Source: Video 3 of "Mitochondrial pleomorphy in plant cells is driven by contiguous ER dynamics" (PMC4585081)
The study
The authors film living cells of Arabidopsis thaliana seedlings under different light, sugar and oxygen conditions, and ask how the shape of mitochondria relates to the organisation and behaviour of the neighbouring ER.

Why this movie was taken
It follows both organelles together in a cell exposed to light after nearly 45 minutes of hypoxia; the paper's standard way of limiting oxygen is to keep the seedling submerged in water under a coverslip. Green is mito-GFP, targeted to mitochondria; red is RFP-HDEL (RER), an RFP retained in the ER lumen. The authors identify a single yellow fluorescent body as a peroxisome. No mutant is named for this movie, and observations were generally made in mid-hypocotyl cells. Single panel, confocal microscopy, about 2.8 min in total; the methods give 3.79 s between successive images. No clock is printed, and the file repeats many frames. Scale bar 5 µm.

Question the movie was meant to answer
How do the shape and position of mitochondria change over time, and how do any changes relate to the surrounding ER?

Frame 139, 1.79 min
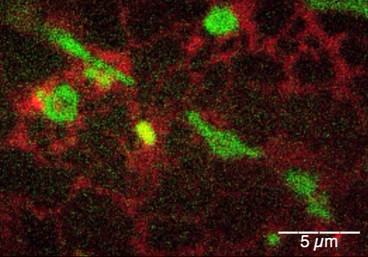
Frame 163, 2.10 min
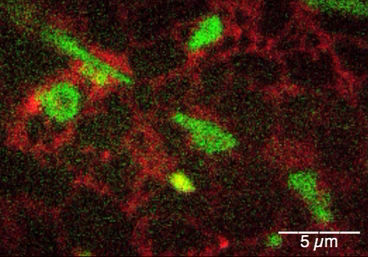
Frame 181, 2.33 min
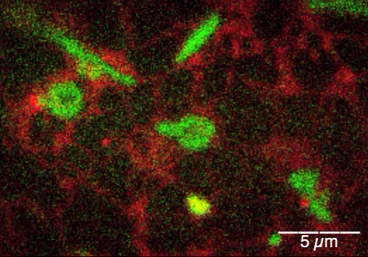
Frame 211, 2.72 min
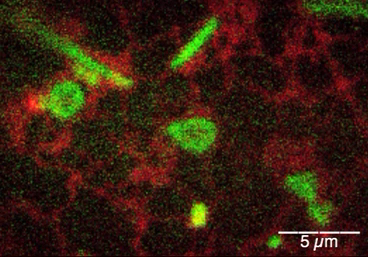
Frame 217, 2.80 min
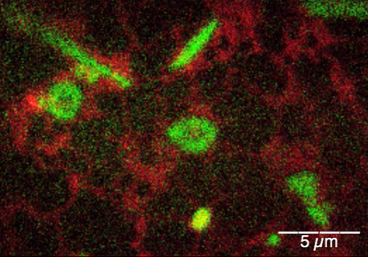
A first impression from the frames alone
A round mitochondrion is drawn through a teardrop into a rod along ER and does not spring back. Seen: a body about 2 µm wide creeps from about 1.7 min, becomes a teardrop by 2.07 min and is a rod just over 4 µm long by about 2.4 min, with its pointed end leading beside an ER strand. It then parks and keeps its length. Its outline area changes little by rough estimate. A solid 2 µm sphere has about twice the volume of such a rod. Inference: the starting body was probably already a flat disc or cup, pulled at one tip by a motor or ER contact and possibly also turning edge-on. It happens while the middle fragment a few micrometres away makes the opposite change, so the two forms interconvert both ways in one cytoplasm within a minute.

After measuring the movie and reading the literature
Round plant mitochondrion moves and reshapes into a rod
In one plant cell brought into light after oxygen shortage, one round mitochondrion about 2 µm wide crept along, became a teardrop and then a rod over 4 µm long in under a minute; this is a clear single case of the stretching of swollen mitochondria that the source paper already describes, and what pulled it is not shown.

What cannot be tested comes first. With one optical plane, no actin marker and no treated control, nothing in this movie can show what force reshaped the mitochondrion. One idea could be tested, that the ER moves first and prepares the path, and it failed.

What is seen is one mitochondrion in one cell. Plant mitochondria short of oxygen swell and flatten, and resume moving when light returns. The upper round mitochondrion sits still, about 2 µm across, for some 20 images, then creeps to the lower left, grows a point at its leading end, and within about ten images is a rod just over 4 µm long and 1 µm wide. Three thresholds agree, drift is under 2 pixels, and a neighbouring round mitochondrion does not lengthen in those frames. The file has 37 different images and its stated intervals disagree, so the tip speed of 0.07-0.09 µm/s is approximate.

Outline area rises 9% and summed brightness 15% while length doubles, which excludes a rigid disc merely turning on edge. The flat brightness of the round stage fits a disc better than a ball, but this is noisy and rests on an assumed blur. A curled body unrolling remains possible.

The claim that it is drawn along ER is only partly supported. A bright ER node lay ahead and crept along the future path before the mitochondrion moved, but 12 of 52 ER nodes in the field crept as far in that direction, so this is ordinary. While the tip advanced, the node moved with it unusually far: only 2 of 52 nodes, itself included, went 0.9 µm or more that way. Either could be moving the other. The tip then passed the node by 1.2 µm, so this node did not tow it to the end.

'Does not spring back' cannot be claimed from six images. The left mitochondrion stretched and rounded again within a similar time, and one body in Video 6 stretched, recoiled and stretched again: 1 of 3 opened movies repeats the round-to-rod change. The middle fragment's opposite change is real but only coincident.

The source figure shows the finished rod, cropped and unlabelled. The text reports swollen mitochondria stretching as the ER reorganises after light, in over 25 observations, and a later paper of the group calls hypoxic expansion reversible. What remains new is the time course of one individual, with a hint of tip-ER coupling that needs more events, 3D imaging and an actin marker.

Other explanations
1. Pure turning of a rigid disc edge-on (about 5%): length would stay near 2 µm; it reached about 4.2. Tilt plus stretch remains possible.
2. A folded, curled or cup-shaped rod unrolling (about 15%): not excluded without 3D; no steady hole in this body. A straight rod standing on end is unlikely: it would look about 1 µm wide, not 2.
3. Towing by the visible ER node (about 10% as main cause): co-moves unusually (2 of 52), but early lead is ordinary (12 of 52) and the tip overtakes it. A smaller ER signal near the tip after frame 181 keeps another contact possible.
4. The mitochondrion pushes or carries the ER node along (about as likely as 3): fits co-motion starting with tip advance; not tested.
5. Actin-myosin pull on the tip, ER a bystander (about 35% as the force; compatible with the main account): 0.07-0.09 µm/s is far below the paper's 0.5-1.5 µm/s motility, and actin is not marked.
6. Drift, focus or splice (under 3%): checks.
7. Lasting shape change: untested. Left body 3.69 x 2.10 µm at frame 97 was back at 2.82 x 2.49 by 121; the Video 6 body recoiled.

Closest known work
PMC4585081 (opened, the source; nearest): same lab, cells and treatment; swollen mitochondria extend and stretch after light as the ER reorganises. Left as new: this individual is not described, and its length, area and tip-versus-ER time course are not given.
PMC8990311 (opened at keyword passages): hypoxia gives donut and assorted mitochondrial shapes in expanded ER, 'the phenomenon is reversible', with a time-lapse; organelle and ER motion actin dependent. No tracked disc-to-rod event in the passages read.
PMC7478960 (search abstract only, not opened): kinesin-driven mitochondrial tubulation at ER contacts in human cells; thin tubules, different motor and cell type.
PMC10726010 (search abstract only, not opened): ER contacts proposed to explain linked plastid-ER behaviour; other organelle.

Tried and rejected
Withdrawn from my first draft: 'ER node moves first and opens the lane'. The control speaks against it: 12 of 52 nodes moved as far in that direction and 20 of 52 as far overall while the body was still (same counts).
Rejected: rigid edge-on rotation; drift, saturation, splice.
Against a steady ER contact at the tip: red just ahead of the tip rose to 1.8-2.0 of background at frames 145-157, then fell to about 0.9 by 181-205 (1.28 at 217).
Solid 2 µm sphere: modelled volume 3.3-4.2 µm3 against 1.7-2.5 for the rod, and a 0.6-0.8 µm thick disc gives 1.6-2.3; depends on assumed blur, and the predicted brightness drop depends on it too.
Middle fragment's opposite change: confirmed, 6.35 to 3.15 µm long and 1.21 to 2.30 wide over frames 121-217, but its area was not steady (4.3-5.8 µm2) and one coincidence shows no link.
Automatic peroxisome track jumped after frame 115; discarded.
Node tracking allows jumps in a noisy mesh (a few tracks have low minimum correlation), so the node counts are approximate.

